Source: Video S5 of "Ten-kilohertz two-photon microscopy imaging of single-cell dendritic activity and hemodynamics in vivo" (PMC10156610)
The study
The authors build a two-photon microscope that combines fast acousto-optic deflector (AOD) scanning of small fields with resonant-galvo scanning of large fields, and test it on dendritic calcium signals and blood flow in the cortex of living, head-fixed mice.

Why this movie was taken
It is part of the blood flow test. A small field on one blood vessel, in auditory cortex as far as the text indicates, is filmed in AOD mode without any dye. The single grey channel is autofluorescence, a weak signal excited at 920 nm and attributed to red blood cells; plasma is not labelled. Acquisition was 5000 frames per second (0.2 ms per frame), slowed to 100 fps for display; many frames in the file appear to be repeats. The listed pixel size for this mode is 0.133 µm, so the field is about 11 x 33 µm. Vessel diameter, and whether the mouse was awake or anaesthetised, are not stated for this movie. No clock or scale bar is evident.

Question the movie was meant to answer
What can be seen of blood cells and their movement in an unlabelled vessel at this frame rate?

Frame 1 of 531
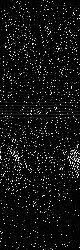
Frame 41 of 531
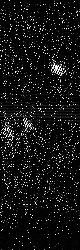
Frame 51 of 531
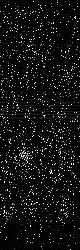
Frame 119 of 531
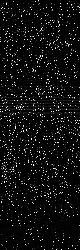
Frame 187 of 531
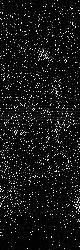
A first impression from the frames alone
Number and size of the bright bodies do not simply match whole red cells: a subset, possibly platelets or organelle-bearing cells, may be what emits. Seen: about 60 bodies could be followed for five or more frames in about 106 ms, and many compact ones are only about 2-2.5 µm across. Established: mouse blood holds roughly 9 million red cells, 1 million platelets and under 0.01 million white cells per µl; mature red cells have no mitochondria, while platelets, reticulocytes and white cells do, and flavins are excited near 920 nm. Inference: at 9 mm/s, a slice 11 µm wide and an assumed 3 µm deep passes about 31,000 µm³ in this time. That would carry roughly 280 red cells at systemic haematocrit (fewer at a lower tube haematocrit), about 30 platelets and well under one white cell. White cells cannot be the general explanation. The count lies between platelets and all red cells, so platelets, reticulocytes plus a few others, or only favourably placed red cells all remain possible. The larger 4-7 µm bodies argue against platelets alone. The focal depth, detection threshold and pixel scale are assumptions.

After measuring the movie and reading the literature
Glowing blood bodies look smaller than red cells
In an unlabelled mouse brain vessel, 46 of 57 tracked bright specks, which the authors call red cells, measure only about 1.2 by 2 micrometres on the paper's own scale, too small for model whole red cells, but what they are was not tested.

What is missing comes first: no label, spectrum or lifetime tells what these bodies are, and my independent check of the pixel scale failed. What follows is about number and apparent size.

The authors film a dye-free cortical vessel at 5000 frames per second, and call each bright moving body a red blood cell. The first reader thought the bodies too few and too small.

The bodies are real. A filter matched to the flow found 58 crossings of one line in 106 ms, against 5 with flow reversed; a stricter cut gave 50 against 0. The count changes with threshold and position. Median speed, 9.48 mm/s, matches the paper. Averaged along their paths, 46 of 57 bodies were compact, near 1.2 x 2.05 um; only 3 exceeded 4 um. Small bodies recur in both other dye-free films, perhaps from the same vessel.

Could whole red cells look this small? Model cells passed through the same tracker say not easily: 0 of 180 biconcave discs of 4-6 um came out compact, while 60 of 60 bodies of 3 x 2 um did. But a third to two thirds of 4 x 2 um ellipsoids also passed, so a squeezed cell is not excluded.

The number is ambiguous. The paper's axial resolution implies 160-270 red cells and about 30 platelets. The 57 seen lie between, and a threshold can hide most red cells. They also exceed the platelet estimate by 1.3-1.9 times, and a 2 x 1 um model, nearer a resting platelet, came out smaller than the real bodies. Platelets therefore fit only loosely.

Two more measurements speak for ordinary red cells. In the paper's smear nearly all red cells glow at 920 nm, and by the printed bar they are only about 3.5-4.2 um wide (by eye). Capillaries in the dye films measured 2.9-3.6 um where the text gives 5 um. Both hint at a short scale, though about a twofold error would be needed to rescue rigid discs. Published work reports red-cell two-photon fluorescence and disc-shaped red cells in living vessels.

My judgement: the observation stands; the interpretation is partly supported. Ordinary red cells and other sources are about equally likely, with platelets at about 0.3. The paper's text, Figs 1 and 4 and supplement give no size or count of these bodies, and eight searches found none. A platelet label in a second channel would decide it.

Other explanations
1. Ordinary red cells that look small: scale error, deformation under shear, or only part of the cell in focus (about 0.5, as likely as all other sources together). For: smear shows red cells emitting; PMC5430894 reports two-photon fluorescence of red cells; smear cells measure only about 3.5-4.2 um against their own bar (by eye), so scale may be short or the cells dried; a threshold would hide most cells and lower the count; 33-67% of 4 x 2 um ellipsoids passed as compact. Against: rigid discs down to 4 um did not (0 of 180 for 4-6 um); by extrapolation the scale would have to be wrong about twofold. The matching speed uses the same calibration and is not independent. 2. Reticulocytes (about 0.07): a few percent of red cells would give roughly 5-15 crossings, and they are not smaller. 3. White cells: too rare and too large, except perhaps an odd large body. 4. Noise or artefact (<0.02): reversed-flow null 0 at >15. The 5-pixel dot lattice (FFT peak) is probably laser-pulse sampling. 5. GFP-bearing blood cells: the mouse strain for S5 is not stated; not excluded (about 0.05).

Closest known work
Nearest: PMC5974075 (opened by keyword passages), label-free multiphoton imaging in rat tumour vessels; red cells identified as round biconcave discs in the FAD two-photon channel. Same: unlabelled blood cells glowing in vivo. Differs: 1110 nm excitation, whole-disc shape visible, no body size or count against expected cell numbers in the passages read. It favours the red-cell rival. PMC5430894 (opened by passages): two-photon fluorescence of human red cells with about 100 ps decay, plasma several times weaker; no single flowing cells sized or counted. PMC9191662 (opened by passages): kilohertz two-photon in mouse cortex, labelled plasma, red cells as dark shadows. PMC4059650 and PMC8880312: seen in searches, not opened. Left as new: only the measured mismatch in size and number of the 920 nm bodies. Eight searches of open titles and abstracts found no such measurement.

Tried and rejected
Repeated frames: none. Noise: rejected by reversed-flow null. Tracker sharpening as the cause of small size: rejected by injection, which returned large discs as large. A first disc simulation used a faulty thickness formula and is superseded by; it gave 6 um discs long axes of 2.5-3.4 um, still under 1% compact. Scale check from dye shadows in S2/S3: fitted speeds of 6-10 mm/s disagree with the paper's 1.35 mm/s, so the 5.8-6.0 um lengths are not trusted; the same call measured capillary widths of 2.9-3.6 um where the text gives 5 um, which, if it is the same vessel, hints that the scale is short and speaks against my reading. The repeat crashed. Scale remains unchecked.

